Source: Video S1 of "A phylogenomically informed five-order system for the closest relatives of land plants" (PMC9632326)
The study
The authors examine a filamentous green alga from an Austrian peat bog, Mougeotiopsis calospora strain MZCH580, by light and electron microscopy, and use transcriptome data to place it among the zygnematophytes, algae related to land plants.

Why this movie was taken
It is part of the basic description of the strain, showing a living, untreated filament during cell division. It is a single-panel, transmitted-light colour view (the matching still series in the paper is differential interference contrast). No fluorescent marker is used; the green is the chloroplast's natural colour. Interphase cells usually have one chloroplast, plate-like to half-pipe-shaped, with a nucleus close to it and a large vacuole. Filaments of this strain are 10–15 µm wide; there is no scale bar. Images were taken at six per minute (10 s apart) and are shown at 10 frames per second. No clock is printed. The black corners are empty image area.

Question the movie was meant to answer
How does a cell within the filament divide, and what do the cell wall, chloroplast and nucleus do meanwhile?

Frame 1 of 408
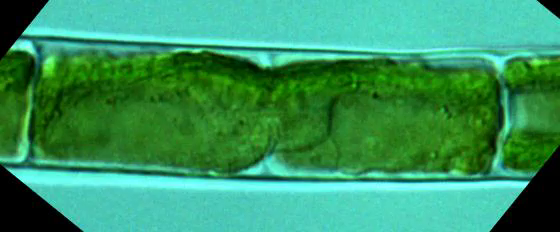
The central cell of this unbranched Mougeotiopsis filament is already partway through cytokinesis. Each cell lies in a cylindrical wall and shares cross walls with its neighbours; at roughly three and a half times as long as wide, this one is probably 35–50 µm long. Its natural pigment marks the chloroplast, normally a single plate or half-pipe beside the nucleus and a large vacuole. To make two viable cells, it must partition the nucleus, chloroplast and cytoplasm while building a new cross wall under turgor. In the filamentous relatives Spirogyra and Mougeota-type algae, a septum grows inward from the side wall and a phragmoplast takes part only at the end (PMC13443282). The authors of this study report no phragmoplast-like structure in this strain, and suggest that ingrowing wall pinches off the chloroplast.

Here the chloroplast is indented at mid-cell from both sides, to about 70% of the inner cell width, while the outer side walls stay straight, so the division is internal and not a constriction of the whole filament. A faint line within the clear wedges probably marks young septum wall; the wedges themselves are probably colourless cytoplasm or vacuole beside it. The chloroplast still bridges the division plane, so plastid division is incomplete. The curved boundaries just beside the indentation could be the edge of a nucleus, vacuole or chloroplast lobe; I cannot assign them, so the mitotic stage remains open.

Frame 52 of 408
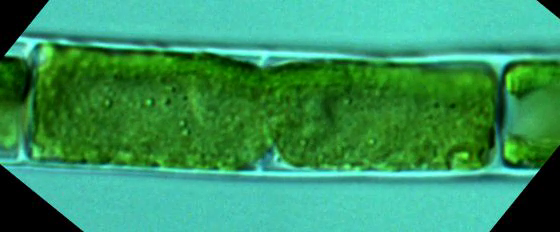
Cytokinesis advances little over these 8.5 minutes. At the division plane the chloroplast narrows only slightly, from just over 70% to just under 70% of the inner cell width; meanwhile the clear wedges shrink as the two plastid halves spread into them, and the chloroplast comes to lie closer to the side wall. This is probably plastid movement and not swelling, because the cell outline stays the same. A thin line still crosses each wedge, supporting a young septum anchored at the side wall. Chloroplast material still bridges mid-cell, so the plastid is not yet separated.

The curved boundary beside the indentation shifts shape and fades to a short groove, so it is a mobile protoplast feature, perhaps a chloroplast lobe or vacuole edge, and not wall. Small granules change position in both halves, suggesting live cytoplasm, but no nucleus can be identified.

The fastest change is next door: the neighbour's chloroplast goes from two side bands to filling the view and back to bands, so it probably turns or slides around its vacuole. In the related *Mougeotia*, the plastid rotates around the cell axis in response to light, using actin (PMC4853393).

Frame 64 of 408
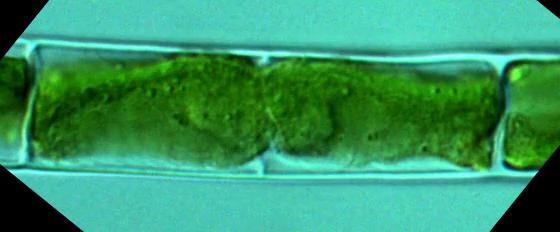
The chloroplast is repositioning in both halves of the dividing cell over these two minutes. It draws away from the side walls, first near the corners and then along much of each half, but stays broad beside the division plane. The focus also shifts, but pigment absorbs at any depth, so the newly clear strips mean real displacement. A half-pipe turning or sliding around the vacuole would do this, probably on actin. Plasmolysis is less likely, because the protoplast still reaches the corners and the neighbour shows no gap.

A short septum stub now stands out at the side wall, reaching toward the tip of the indentation; this is better visibility, not measurable growth. Rounded bodies emerge on both sides of it, the clearer one where the curved groove was. Their paired position makes daughter nuclei plausible, though plastid lobes remain possible. Pigment still spans the middle.

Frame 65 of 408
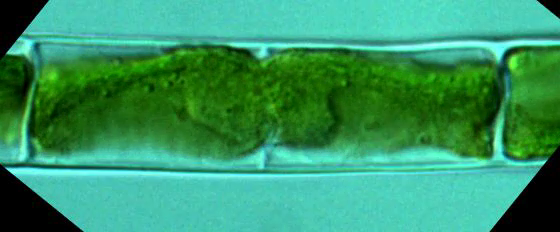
Division makes no measurable progress here, but the chloroplast's withdrawal from the side walls goes on: the clear strip along the right half widens, and the neighbour's plastid fills noticeably more of its cell. That is several times more change than in the steps before or after, and the filament shifts as a unit with a small change of focus, so the recording may have paused briefly and this step may last longer than 10 seconds. For the same reason the sharper indentation and septum stub cannot be read as growth. The stub still meets the side wall and points toward the tip of the indentation, as expected if new wall is laid down from the edge inward. Pigment still crosses mid-cell, so the chloroplast appears undivided at this depth.

The sharper view does help with the paired bodies beside the division plane. The clearer one now has an abrupt, slightly irregular edge, with granular pigment that runs into the main chloroplast band. This makes a folded chloroplast margin or lobe more likely than the daughter nucleus I suggested earlier, although a colourless nucleus could lie above or below it.

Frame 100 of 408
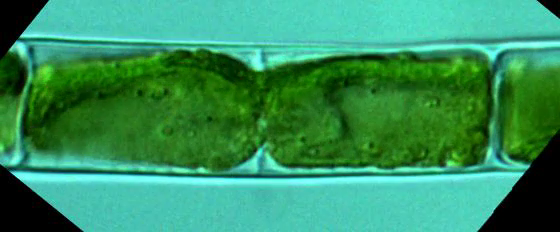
The two halves of the dividing cell now move their chloroplast material partly independently. Over these six minutes the left half's plastid spreads until it nearly fills its compartment, withdraws sharply from both side walls within about a minute, then partly returns. The right half's spreads too, but it draws back and refills on a different schedule. Such quick reversals fit a flexible half-pipe turning or sliding around the vacuole, probably on actin, and argue against growth or lasting shrinkage. The right neighbour's plastid also comes to fill more of its cell, so this motility is not special to division.

Cytokinesis is slower: the septum stubs remain short at both side walls. Small clear gaps now punctuate the pigment between the furrow tips, suggesting that the chloroplast is thinning or starting to separate in the division plane, though its thicker side still seems continuous. The curved margin in the right half persists through all this movement, so it is a lasting plastid fold or lobe edge, perhaps shaped by an unseen nucleus.

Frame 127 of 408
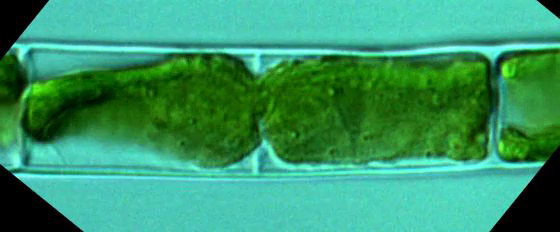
The chloroplast is now being pinched measurably at the division plane: over these 4.5 minutes its waist narrows from about 62% to just over half of the inner cell width, faster than before. The septum arms look longer in the widened wedges at both side walls, although the plastid's retreat also exposes more of them. Wall growing inward against the plastid would explain both, but the plastid's own contraction would look much the same.

The left half's chloroplast also goes through another cycle of spreading and withdrawal, about as large as the previous one. For about the first two minutes the plastid fills this half, with scalloped margins against both side walls. Its far end then pulls inward and narrows to a thick, curved band by the outer cross wall, yet it stays broad near the division plane. The plastid therefore seems held there and free to curl or turn at its outer end, probably moved by actin. Faint lines in the vacated space may be cytoplasmic strands, which would argue against plasmolysis. The right half stays mostly filled, but the neighbour beyond it clears its centre within about 50 seconds, so each plastid keeps its own schedule.

Midway through, dense margins of both halves converge on the pigmented waist, so the earlier small gaps do not show separation.

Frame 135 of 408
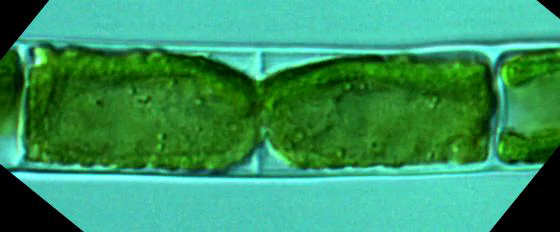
The left half's chloroplast reopens within 80 seconds, reversing its withdrawal. The curled outer end unrolls fastest in the first 30 seconds, and the margins then reach both side walls, leaving a dense rim around a paler sheet. This looks like a half-pipe seen face-on, and such quick recovery argues further against plasmolysis or damage. Actin-driven movement remains likely but untested here. The right plastid briefly leaves one side wall near its outer end, then returns.

Beside the septum, both plastid halves draw back together from the opposite side wall, widening the clear wedge there while the septum stub keeps roughly its length and the waist stays near half of the cell width. Shared movement at the waist fits a plastid still joined across the division plane, where pigment persists. The wedges are probably clear cytoplasm or vacuole flanking the septum. No nucleus can be identified.

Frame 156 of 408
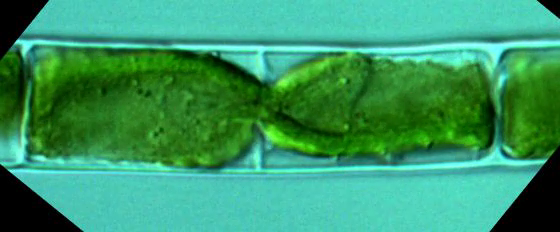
The dividing cell's chloroplast is pinched further at the division plane while its two halves turn in opposite senses. Over these 3.5 minutes its pigmented waist narrows from about half of the inner cell width to just over two-fifths. The septum can now be traced from both side walls almost to the waist. This fits continued inward wall growth, although the plastid's retreat also exposes more of the wall. An advancing septum could constrict the plastid, as the study's authors propose and as reported for Spirogyra, whose chloroplasts are severed by the ingrowing septum (PMC13519894); plastid-intrinsic division machinery cannot be excluded here, and pigment still bridges the gap.

About a minute in, dense plastid margins in both halves converge on the waist, as a half-pipe gathered at its middle should look. Later, the left half keeps a dense band along one side wall and the right half along the opposite one, so the waist probably acts as a flexible hinge. The right plastid's outer end also leaves its side wall, sharpening the curved fold and strengthening the case that this edge belongs to the plastid. The right neighbour's plastid fills in too; no nucleus is identifiable.

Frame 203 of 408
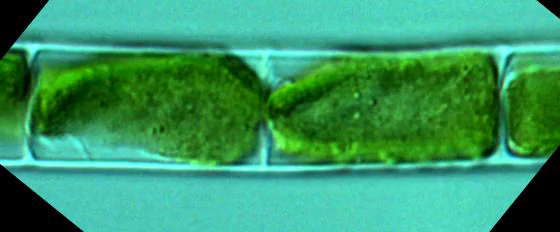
The chloroplast is pinched further, and in this focal plane it may be starting to separate. Over these 7.8 minutes its waist narrows from just over two-fifths to about a third of the inner cell width, with most of the narrowing done by midway. The pointed waist gives way to two blunt ends facing each other across the septum, and late in the interval a faint pale line at times runs along their contact, perhaps new wall or a gap between them. The contact is still too broad and dark to tell touching ends from a remaining bridge. Septum wall can be followed from both side walls to this contact, consistent with inward growth.

The left plastid also shows what its motility is: its dense margin swings from one side wall to the other in about four minutes, then returns through the same two-edged view, as a half-pipe rocking about the cell's long axis would. Its outer end then curls away from one corner, exposing a thread that is probably a cytoplasmic strand. The right plastid keeps its own schedule, so any remaining link is loose. Midway, a faint ring with a central spot appears in the left half and stays in view for over two minutes, possibly a daughter nucleus with its nucleolus; if so, mitosis is already over.

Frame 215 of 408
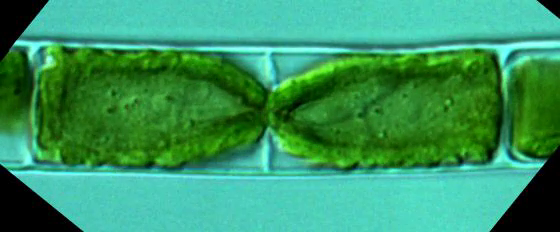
The left daughter half's chloroplast rolls back to a face-on position within two minutes, while the division site barely changes. Its curled outer end opens over the first minute, covering the strand-like thread and reaching the side wall it had left; then dense margins come up along both sides and the outer cross wall around a paler sheet. Granules near the plastid shift toward mid-cell width at the same time, as turning would predict, though they may be streaming in the cytoplasm instead. Actin is still the probable driver.

The two plastids now nearly mirror each other, each tapering to the septum gap, so the left one's blunt end in the last interval was largely its orientation. Pigment from both halves still meets over about a third of the inner cell width, and this view cannot tell a connecting isthmus from two touching tips; the faint pale line along the contact shows again in some frames and fades in others. Septum wall reaches the waist from both sides without measurable further growth. No nucleus is identifiable, so the possible post-mitotic nucleus remains unconfirmed.

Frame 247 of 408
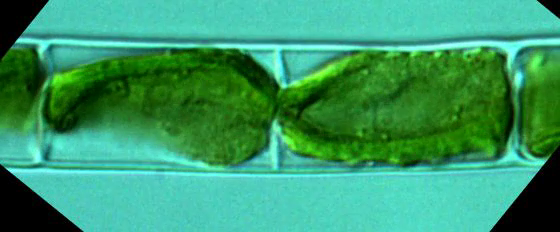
The left daughter half's chloroplast completes one full rocking cycle and starts another, while cytokinesis pauses or advances too slowly to see. Its outer end curls off one side wall within two minutes, opens to face-on about 100 seconds later, then curls away again further than before, a repeat of roughly 3.5 minutes. A cluster of granules moves toward the dense plastid margin and back in the same rhythm, which favours carriage with the plastid over independent streaming.

The right plastid tilts more gently: its dense band strengthens on the opposite side wall at both times the left one is curled. This counter-turning suggests loose mechanical coupling through the waist or the surrounding cytoplasm, so I overstated their independence earlier. A shared actin-driven rhythm could look the same.

Pigment still meets at a narrow waist, so a joined plastid remains possible. One septum arm now slants slightly, perhaps because the young wall is still flexible, though focus could contribute. The cell does not measurably elongate, and no nucleus is identifiable.

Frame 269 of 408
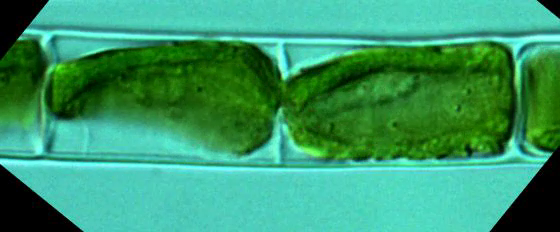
The left daughter half's chloroplast completes another rocking cycle in about 3.7 minutes, while the division site stays essentially unchanged. Its outer end opens to face-on within 70 seconds, holds for roughly 40, then curls away again; this repeatable reversal fits regulated motility, probably actin-based.

The right plastid changes how it moves relative to the left. Its outer part first draws back from one side wall, but as the left recurls, its dense margin builds on the same side as the left's instead of the opposite one. My inference of coupled counter-turning is therefore weakened: any link through the waist is loose enough for each half to set its own phase.

A thread reappears in the left half's vacated corner, so it persists while the plastid covers it; it is probably a cytoplasmic strand, although a wall feature is possible. A pale oval within the right half becomes clearer and could be a nucleus, but no nucleolus is distinguishable and a plastid fold would look similar. Pigment still meets at the waist, and septum growth is not measurable.

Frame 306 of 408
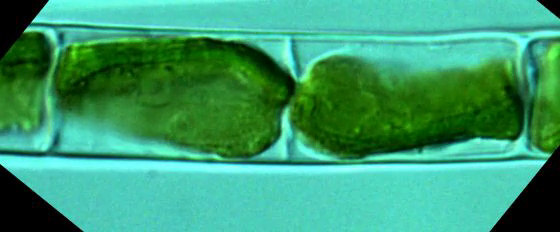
The right daughter half now makes the larger chloroplast movement. For about two minutes its plastid stays nearly face-on; its dense margin then builds along the opposite side wall, and over the last two minutes the outer part rolls away from the wall it left, while its end at the septum stays broad and rounded. The left plastid goes through another opening and recurl in about four minutes, then starts to reopen. At peak curl the two halves lie on opposite sides again, so the weaker coupling I inferred last time still allows counter-turning, but does not fix it. Probably actin-driven rolling of each half-pipe explains both.

The turning exposes a round, sharply outlined body with an internal spot in the right half, and an oval to ring-like one in the left. This genus is known to lack pyrenoids, so paired daughter nuclei become more plausible, though vacuoles or plastid folds remain possible. If they are nuclei, mitosis is over while the septum is still closing. The septum arms do not measurably advance, and pigment from both halves still touches at the waist; one arm slants more, perhaps because young wall is flexible.

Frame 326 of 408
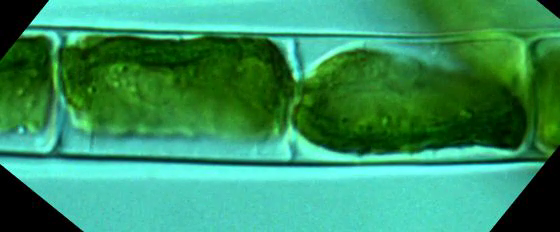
The two chloroplast halves are probably separate or nearly so: the left plastid now ends broadly against the septum, the right one is rounded, and a pale line, probably septum wall, runs between their facing edges and can be followed, dimmer, through the middle of the contact. A thin bridge out of focus is still possible, and septum closure at every depth is not proven.

Plastid rolling continues. The left plastid curls again along one side wall for over a minute, then its outer part reopens, leaving a clear strip along the opposite wall. The right plastid first spreads toward the wall it had left, then curls away again over about 80 seconds as the left one reopens. The halves thus change in opposite directions, each probably driven by its own actin. Near the end a second, out-of-focus filament suddenly overlaps the right half's outer end, so the haze and extra darkness there are not plastid.

In the left half, a smooth curved rim sharpens midway and holds its place while the plastid moves around it, modestly favouring a nucleus over a plastid fold, though no nucleolus is resolved.

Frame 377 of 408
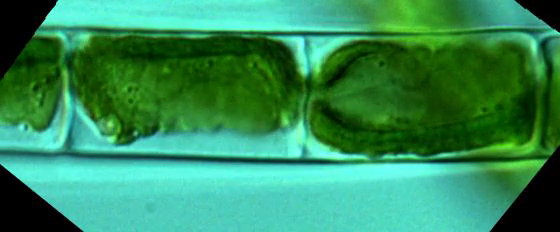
The new wall now seems to divide the cell: from early in this interval the septum can be followed as a thin line from one side wall to the other, with the left plastid's rounded tip on one side of it and the right plastid on the other. It dims where the two plastids press against it, so closure at every depth is not proven, but separate plastids are now the simplest reading.

Each plastid rolls within its own compartment. The left one curls along one side wall over about two minutes, opens to face-on in a little over two more, recurls in two, then reopens less fully, a cycle of about four minutes from curl to curl. The right plastid first shows a notched septum-facing end, two dense margins flanking a paler centre as in a half-pipe seen into its open side. It then stays rolled to one side through the left's opening and recurl, and turns back to the notched view at the end, so the phases are not locked; separate actin-driven movement remains the likeliest cause.

Early on, rounded bodies about a third as wide as the cell stand out in both halves at once, the left one with an inner ring or spot. Their pairing makes daughter nuclei likely, so mitosis was probably finished before now, though no marker confirms it. The thread in the left half bends and comes and goes with the plastid, favouring a cytoplasmic strand over a wall feature.

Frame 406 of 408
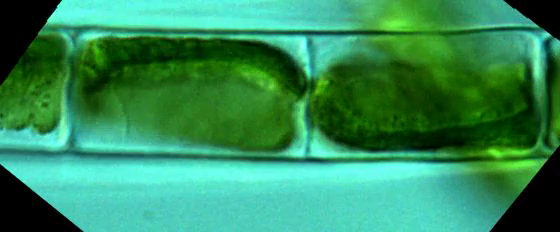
The two chloroplasts keep rolling separately on either side of what looks like a complete cross wall. The left plastid's outer end curls off its corner within 50 seconds, then the plastid reopens from the septum end outward. By about three minutes it shows two dense margins around a pale sheet, holds there for nearly a minute, and starts to turn again. Over the same period the right plastid rolls away from one side wall and stays gathered along the other; its notched septum end becomes rounded, so the notch was an orientation of the half-pipe and not a lasting shape. Actin remains the probable driver.

The turning briefly exposes a smooth, rounded outline in the right half, which could be a daughter nucleus, but no nucleolus confirms it. The thread in the left half is again visible through or beside the thin plastid, so it persists whether or not the plastid covers it.

While the left plastid is face-on, its tip ends in a smooth, rounded edge against one side of the septum, and the septum passes it as an unbroken line from side wall to side wall. Plastid division therefore looks complete in this focal plane, and septum closure is likely, though a pore above or below it could be missed.

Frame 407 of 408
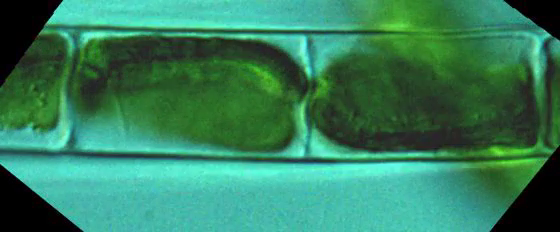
Neither wall nor plastid division advances measurably in these 10 seconds. The septum still crosses the cell from side wall to side wall, with the left plastid's tip against its middle and the right plastid's rounded end directly opposite. Both tips press close to the wall at the same point, so a fine pore or isthmus out of focus cannot be excluded, but nothing in view joins them.

The left plastid continues the roll it began about half a minute ago. The free margin of its sheet slopes away from the side wall more clearly toward the outer end, and the probable cytoplasmic strand crosses the space there. The right plastid stays gathered along its side wall. The darker look of its pigment is shared by the neighbouring cell and appears abruptly, so it reflects the image and not a change in chlorophyll. No nucleus is identifiable.

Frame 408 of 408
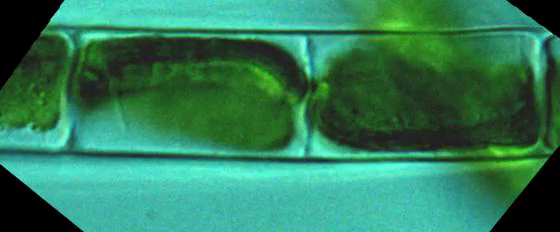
The left daughter half's chloroplast keeps rolling: within 10 seconds its free margin withdraws further from the side wall, mostly toward the outer end, exposing more clear space, while its dense margin and septum end stay put. The probable cytoplasmic strand holds its place as the plastid edge passes it, so the plastid is moving rather than the whole protoplast shrinking. Actin is still the likely but untested driver.

The right plastid draws back slightly from the septum on one side, leaving a small pigmented point aimed at the middle of the wall, opposite the left plastid's tip. The septum line runs between the two, so this is more simply the tip of a turning half-pipe than a tether, although a link at another depth cannot be ruled out.

The septum shows no measurable advance. The movie therefore ends with two compartments divided by a wall that looks complete in this focal plane and with independently moving plastids, consistent with inward wall growth; closure at other depths and the identity of the rounded, possibly nuclear bodies remain unproven.

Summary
A *Mougeotiopsis* cell divides inside its rigid cylinder by building a cross wall from the side walls inward while its single chloroplast is pinched at the middle. The movie starts with this under way: at 0 min the plastid is indented to about 70% of the inner cell width, beside short septum stubs. Pinching is slow for the first 15 min or so (to about 62%), then faster: about half at 21–22 min, just over two-fifths at 26 min and about a third by 34 min, with septum wall reaching the waist from both sides. The waist then changes little for some 20 min. From about 54–57 min the septum can be followed as a thin line right across the cell, with a rounded plastid end on each side, and this is clearest again near 66 min.

Meanwhile each half-pipe plastid rolls within its compartment, the left one repeatedly, in cycles of roughly 3–5 min. The movement is probably actin-driven, and its reversibility argues against plasmolysis. The daughter compartments do not measurably elongate.

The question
The movie answers most of it. Wall: septum arms attached to both side walls (frames 100 and 215) become a line traceable across the whole cell (about 329–400), as expected for inward growth. Changing focus and the retreating plastid prevent a wall growth rate, and closure above and below the focal plane is not shown. Chloroplast: it is still joined when the wall starts to grow, is progressively constricted at the division plane (1, 127, 156, 203), and looks separated in this plane by the end. This agrees with the study's own reading that ingrowing wall seems to pinch off the plastid, with no phragmoplast-like structure seen. Nucleus: mitosis is never seen. A ring with a central spot in the left half (about 172–190) and paired rounded bodies in both halves (about 300–305 and 334–341) are likely daughter nuclei, and a similar body lies against the plastid of a daughter cell in the companion movie. If so, nuclear division was over before the septum closed, but no marker confirms it.

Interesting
1. The plastid keeps rolling while it is being divided, and the left half cycles every 3–5 min. The companion movie shows similar rolling in another dividing cell. I am confident of the movement, but not of its cause. It could be a light response or spontaneous; in *Mougeotia*, light-driven rotation uses actin (PMC4853393). Latrunculin, a microtubule inhibitor and changed light intensity or direction would separate these.

2. The two halves sometimes turn oppositely and sometimes together, with the phase shifting before the plastids look separate. This could mean each half has its own motor system and the waist is a flexible hinge. Confidence is moderate. Tracking both margins in many cells, with 3D chlorophyll imaging of the waist, would test it.

3. Pinching runs fastest between about 16 and 30 min, then the plastid waist and the septum gap stay together at about a third of the cell width before the wall line is seen across it. The wall may do the cutting: Spirogyra lacks most canonical plastid division genes, including FtsZ, and its chloroplast is severed by the septum (PMC13519894). Confidence that this holds here is moderate, because one focal plane could hide a bridge or an earlier closure. Staged electron tomography, a callose or cellulose stain, a check for plastid division genes in this alga's transcriptome, and wall-synthesis inhibitors could show which comes first.

